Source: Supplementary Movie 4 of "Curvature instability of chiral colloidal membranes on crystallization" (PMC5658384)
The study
The authors assemble membranes one rod-length thick from M13KO7, a filamentous virus 1.2 µm long and 6.6 nm wide that acts as a chiral (left-handed) rod. The non-adsorbing polymer PEG pushes the rods together side by side. Cooling raises the PEG osmotic pressure, and the authors use this to study how a membrane changes from fluid to solid. No living cells are involved.

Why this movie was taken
It is one of a set following single membranes through this change. One membrane is seen face-on, apparently by differential interference contrast (DIC) microscopy, with no fluorescent marker; grey shading reflects optical gradients, not a label. For such kinetics the paper used 22 mg/ml PEG and cooling from 30 to 15 °C; the exact settings for this movie are not given. There is a single panel. The printed clock runs from 00:00 to 00:50, apparently minutes:seconds, over 102 frames (about 0.5 s apart). Scale bar 10 µm.

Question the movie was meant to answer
How do the surface, outline and focus of the membrane change, if at all, over time, and where?

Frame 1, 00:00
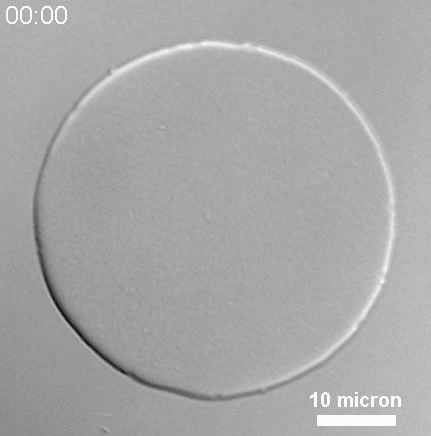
The virus rods have assembled into a single round sheet about 45 µm across and one rod length (1.2 µm) thick. Seen face-on, most rods should stand roughly end-on to us, probably around ten million of them, far too closely packed to resolve. PEG is excluded from the gaps between rods, so its osmotic pressure presses them side by side. In fluid membranes of this kind, rods diffuse past one another within the layer, and line tension rounds the outline because exposed edge is costly. The rods' left-handed chirality favours twist, which a flat layer of parallel rods cannot accommodate. In related membranes, twist is therefore confined near the edge, where the rods tilt.

Cooling raises the osmotic pressure and should squeeze the rods into a denser, ordered lattice. The experiment asks where that solid first appears, how it spreads, and whether the sheet stays flat and round.

For now the membrane looks uniform and flat. Its interior shows almost no relief, with no visible boundary between phases, and strong optical gradients occur only at the rim. The nearly circular outline fits a fluid sheet, although one still frame cannot prove fluidity. Small bumps and slight waviness along the edge could be thermal undulations, protruding rods or attached aggregates.

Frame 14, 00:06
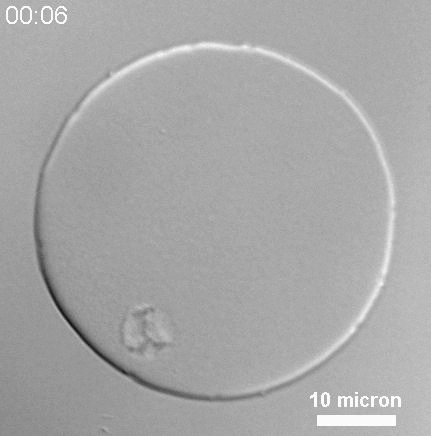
A solid probably nucleates inside the membrane and spreads into the surrounding fluid. For about five seconds the sheet stays smooth, as expected if cooling makes it supersaturated before an ordered cluster large enough to grow forms. A patch about 3 µm wide then appears roughly 6 µm in from the rim, and by 00:06 it spans 6–7 µm, so its front advances at about 2 µm/s. Spreading from one point argues against a debris particle landing on the sheet.

A faint speck sat at this site beforehand, so a defect or trapped particle may have seeded the patch, although other specks have not. In a companion movie of a membrane with two nuclei, both also form at visible specks.

The patch is rough, with branching ridges and grooves. Rods there have probably tilted or shifted out of the layer; DIC cannot show the lattice itself. Denser packing alone may not explain this: in another companion movie, a smaller, nearly achiral membrane solidifies without coarse ridges, so the rods' unrelieved twist is a likely contributor.

The rest remains smooth, and the edge's waves keep shifting, supporting the earlier fluid reading.

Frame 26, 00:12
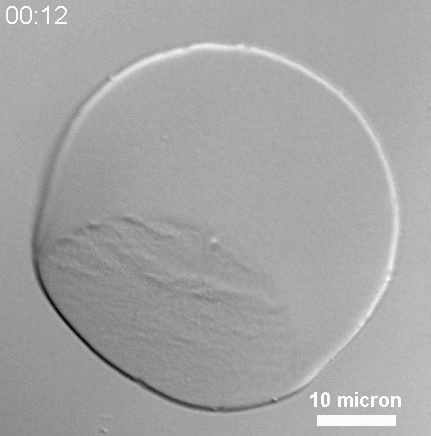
The solid keeps growing at the expense of the fluid, from a 6–7 µm patch to a domain about 30 µm across, covering over a third of the sheet. Its inner front still advances at roughly 2 µm/s without obvious slowing. Growth limited by bringing rods in from afar should slow, so rods probably join the lattice locally at the front.

The solid reaches the nearby rim at about 00:08–00:09, and the membrane then loses its roundness, mainly by being pushed outward. The rim closest to the nucleus barely moves, but the solidified rim along one side of it bulges out by 1.5–2 µm, so the stretch between looks flat. On the other side, the fluid rim ahead of the front draws in by almost 1 µm and bends sharply where the front meets it; blurred shading there suggests that the sheet is tilting out of focus. The projected area rises slightly, by about 2%, so simple contraction on solidifying does not explain the new shape. A rigid solid resists the line tension that would round a fluid.

The first branching ridges stretch into near-parallel wrinkles and then fade, leaving finer texture behind the front. The coarse relief is therefore partly transient, probably buckling or rod displacement that relaxes, rather than a fixed feature of the solid.

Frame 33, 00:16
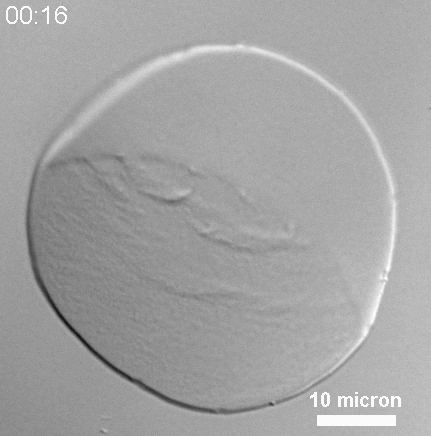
The solid goes on converting fluid, from over a third of the membrane to nearly 60%, passing half at about 00:14–00:15. Its inner front still covers about 2 µm/s without slowing, which again favours local joining of rods. The points where the front meets the rim slide faster, at 3–4 µm/s on both sides, so the front becomes broader and flatter.

Distortion travels with the front. On one side, the fluid edge ahead straightens, draws in by 1–1.5 µm, and its rim broadens and blurs, probably because it tilts out of focus. Once the front has passed, the rim springs out to about 1 µm beyond its original position and is sharp again. On the other side, newly solid rim bulges by up to 2 µm. Older solid rim barely moves, as expected if the lattice locks its shape. The projected area keeps rising slowly, so the solid probably pushes and bends its surroundings rather than simply contracting; chirality-driven bending is a likely source of the stress.

A crescent-shaped fold about 6 µm long forms at the front, then stays put as the front moves on. An older ridge also persists, so the earlier fading is only partial: some buckles or grain-boundary-like defects are being trapped.

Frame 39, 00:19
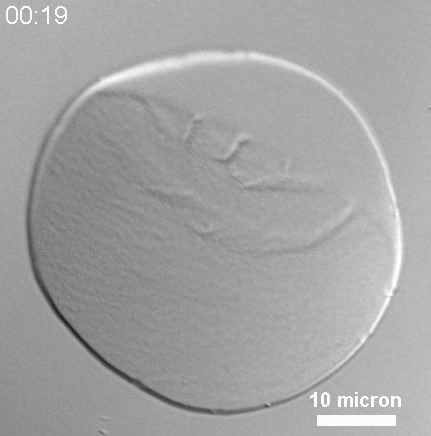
The solid keeps consuming fluid, from nearly 60% to about four-fifths of the membrane. Mid-front it still advances at about 2 µm/s, while both contacts with the rim slide at roughly 3–4 µm/s. The front, which bulged into the fluid, becomes nearly straight. Much of the faster sliding is geometry, because the front meets the rim at a shallow angle. Measured at right angles to itself, the front moves at nearly 3 µm/s beside the blurred rim but at 2–2.5 µm/s beside the opposite rim. The free edge therefore does not speed growth equally everywhere; bending or tilt on the blurred side may contribute.

The rim repeats its sequence further along. Ahead of the front, the fluid edge is blurred and drawn in by about 1 µm; once solidified, it springs outward by 1–2 µm and sharpens. The older solid rim again barely moves.

The crescent fold flattens to a fainter ridge and the older ridge disappears, so my earlier reading of them as trapped defects now looks doubtful. Fresh kinks arise at the front, and a long curved ridge keeps lengthening with its tip near the front. Buckling is probably renewed where fluid becomes solid and then largely relaxes behind.

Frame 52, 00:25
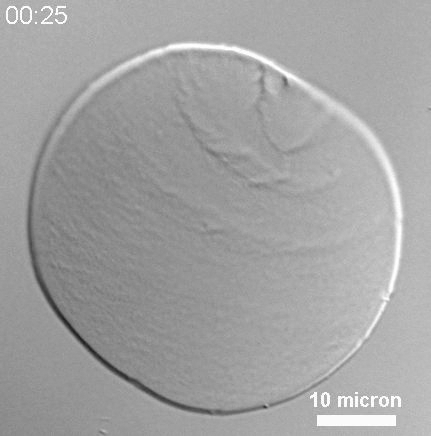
The solid appears to finish consuming the fluid by about 00:23, when the front runs into the rim across from where it began. Mid-front it advances at 2–3 µm/s to the end, so the shrinking fluid does not visibly starve it, again favouring local joining of rods.

Along the way, kinks travel with the front and leave ridges behind. The upper rim moves outward by about 1 µm and sharpens, as before. The last stretch to solidify instead is drawn in by 1–2 µm and stays flattened, with a small puckered pocket at the edge. A crease runs inward from the pocket and joins a curved ridge, already enclosing a smooth area. Earlier distortions could probably be passed on to fluid ahead; here none remains to absorb the mismatch.

From 00:23 to 00:25 the flattened outline, pocket and nearby ridges barely change, while the long curved ridge from 00:19 has faded. The rim beside the pocket, however, starts to broaden and blur, probably because this side is bending out of the focal plane. Relaxation is therefore incomplete near the finish, where folds or defects may be trapped. DIC cannot exclude a small fluid remnant.

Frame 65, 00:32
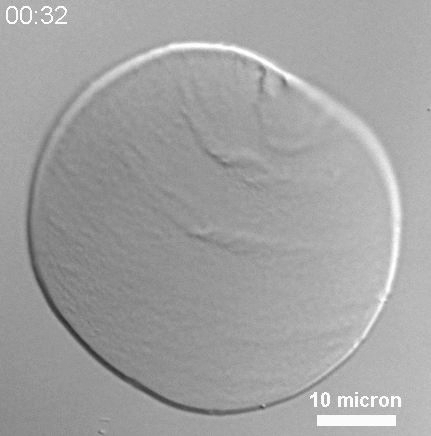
The membrane now behaves as a solid that is slowly redistributing stress. No new front crosses it, and its flattened sides do not round up, although line tension should still pull on the edge. A rigid lattice would hold such a shape, whereas a fluid sheet would be expected to relax.

Relaxation is uneven. Near the last part to solidify, the lower curved ridge fades gradually and the next ridge inward breaks into shorter pieces, but the puckered pocket stays at the rim. Meanwhile, a small mark near the centre sharpens into a fold about 8 µm long, so wrinkles are not simply dying away as my earlier notes suggested. Strain is probably passing from some buckles to others, while the pocket may be pinned by a defect or trapped fold.

The rim beside the pocket broadens and blurs, probably as that side bends or tilts out of focus. Uniform focus drift alone would not readily sharpen one fold while others fade.

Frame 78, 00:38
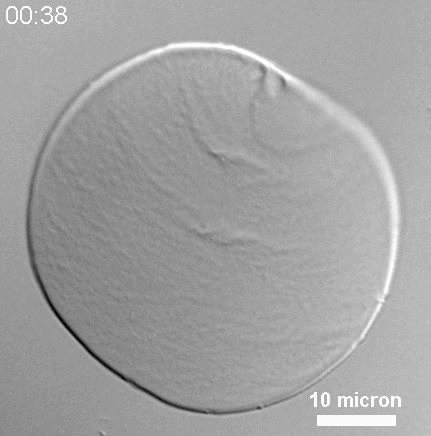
The membrane keeps its outline while stress redistributes inside it, as expected of a solid. The flattened sides do not round up, and the rim shifts by no more than a few tenths of a micrometre, which is within drift.

The main change is beside the puckered pocket. The crease running inward from the pocket was already joined to the lower curved ridge; it now drifts about 1 µm toward the middle of the sheet and bows, so the arc around the smooth area widens to roughly 12 µm across. The lower ridge has softened but persists. The rim of this area stays broad and blurred, so it is probably a flap bent out of plane along a curved crease, perhaps pinned at the pocket. In a companion 3D reconstruction of a single-nucleus membrane of similar size, one side lifts by about 4 µm, which fits this reading. A remnant of fluid could also look smooth, but no front visibly invades it.

The central fold that had sharpened softens again, while the next fold toward the pocket persists. Finer texture elsewhere looks clearer as the opposite rim sharpens, so focus may explain part of it.

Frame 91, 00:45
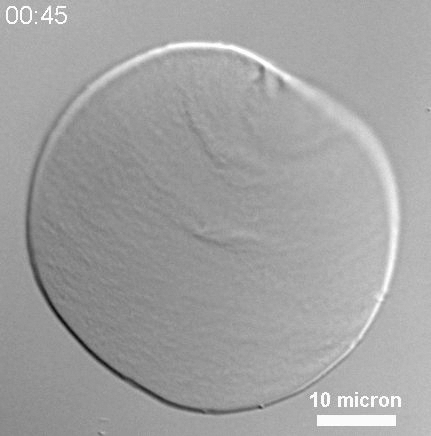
The membrane holds its shape as a solid while the creases inside it keep relaxing. Its flattened sides still do not round up, and the pocket stays at the rim, only slightly softer.

The arc beside the pocket largely fades: the crease running inward from the pocket becomes barely visible, and the lower ridge turns faint and broad. No front crosses the smooth area it enclosed, yet the rim there stays blurred. My picture of a flap hinged on a pinned crease therefore looks too rigid; the bend is probably now spread over a wider area.

The next fold inward loses its arm toward the blurred side, while its arm toward the upper rim becomes a more continuous line about 9 µm long. Strain may be collecting along a defect such as a grain boundary, which DIC cannot identify. The central fold sharpens and softens repeatedly without a trend, so its earlier changes may reflect small out-of-plane fluctuations or focus rather than strain transfer.

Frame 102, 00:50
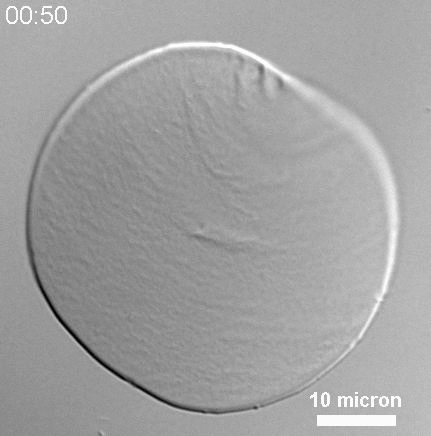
The membrane remains a solid that holds its shape but still carries stress. Some 27 s after the front finished crossing it, its flattened sides have not rounded up, and the pocket and the blurred rim beside it persist.

The clearest change is next to the pocket. At about 00:49 a crease roughly 5–6 µm long becomes sharp, running inward from the rim about 3 µm from the pocket and nearly parallel to its wall. It is probably not wholly new. Its inner part continues the crease that once ran from the pocket, which had been fading while it shifted sideways by 2–3 µm in all; the stretch that now reaches the rim was not distinct before. The crease has therefore probably detached from the pocket and moved, as expected if a buckle can migrate through the sheet rather than being pinned. Roughness elsewhere and the opposite rim sharpen in the same half-second, so a focus change probably makes the crease more visible too.

The next fold inward softens, roughens and thins from second to second, so my suggestion that strain was collecting along a defect there looks doubtful. Small out-of-plane bending could explain it equally well.

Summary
PEG presses the virus rods side by side into a sheet one rod-length thick, and stronger osmotic pressure on cooling favours an ordered solid over the fluid. Until about 00:05 the membrane is smooth and round, about 45 µm across, with edge waves that fit a fluid shaped by line tension. A rough patch then appears inside it, probably a single solid nucleus. It spreads at roughly 2 µm/s without visible slowing, reaches the near rim at 00:08–00:09, covers half the sheet by 00:14–00:15 and meets the opposite rim at about 00:23. A steady speed suggests that rods join the lattice locally. Wrinkles form at the front and largely relax behind it. On one side, fluid rim ahead blurs and draws in; most rim moves outward on solidifying, but the last stretch stays flattened, with a pucker, and bends out of focus. Through 00:50 the outline changes little, as expected of a solid, while creases fade and shift; the one that sharpens at 00:49 is probably an older crease that moved away from the pucker.

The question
The movie answers this clearly for what changes and where, but only partly for why. The surface roughens from one site near the rim, and the rough region crosses the whole sheet between about 00:05 and 00:23 (00:06, 00:12, 00:19, 00:25). The outline goes from round to irregular: rim beside the starting site bulges outward by 1.5–2 µm (00:12), and rim where solidification ends is drawn in and flat (00:25). It then largely holds to 00:50. Rim beside the front loses focus and regains it, but next to the pucker the blur begins by 00:25, deepens and persists. The solid is therefore probably bent as a whole on that side; a companion 3D reconstruction of a similar single-nucleus membrane shows one side lifted by about 4 µm. DIC shows neither lattice order nor rod density or tilt, so "solid" is inferred here; in a companion movie with sparse labelled rods, rods in the bulk of a solid membrane are immobile.

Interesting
First, the final sheet is 43–44 µm along the growth direction but about 47 µm across it, and its projected area rises by 5–6% by 00:22 before slipping to about 4% above the start. Simple contraction does not predict this. A nearly achiral companion membrane solidifies flat, with no coarse ridges, so chirality probably drives the bending; rods tilting to satisfy twist might also widen the sheet. That control is only half as wide, and a two-nucleus chiral membrane shows no lasting area gain. I am confident of the shape, less of the cause. Tracking sparse fluorescent rods and measuring height during growth, in chiral and achiral membranes of equal size, would test this.

Second, the front's contacts with the rim reach about 4 µm/s while its middle holds near 2 µm/s. Much of this is oblique geometry: measured at right angles to itself, the front moves at nearly 3 µm/s beside the blurred rim but 2–2.5 µm/s beside the opposite one. Whether the free edge or bending speeds growth on that side is a guess. Comparing membranes of different size, or weaker chirality, would help.

Third, the nucleus appears at a faint speck, and the lasting central fold lies near another. Both nuclei in the two-nucleus companion membrane also form at specks, which strengthens the idea that trapped particles or defects seed solid, though other specks here stay inactive. That they pin folds is a weaker guess. Repeated melting and cooling, or added beads, could test it.

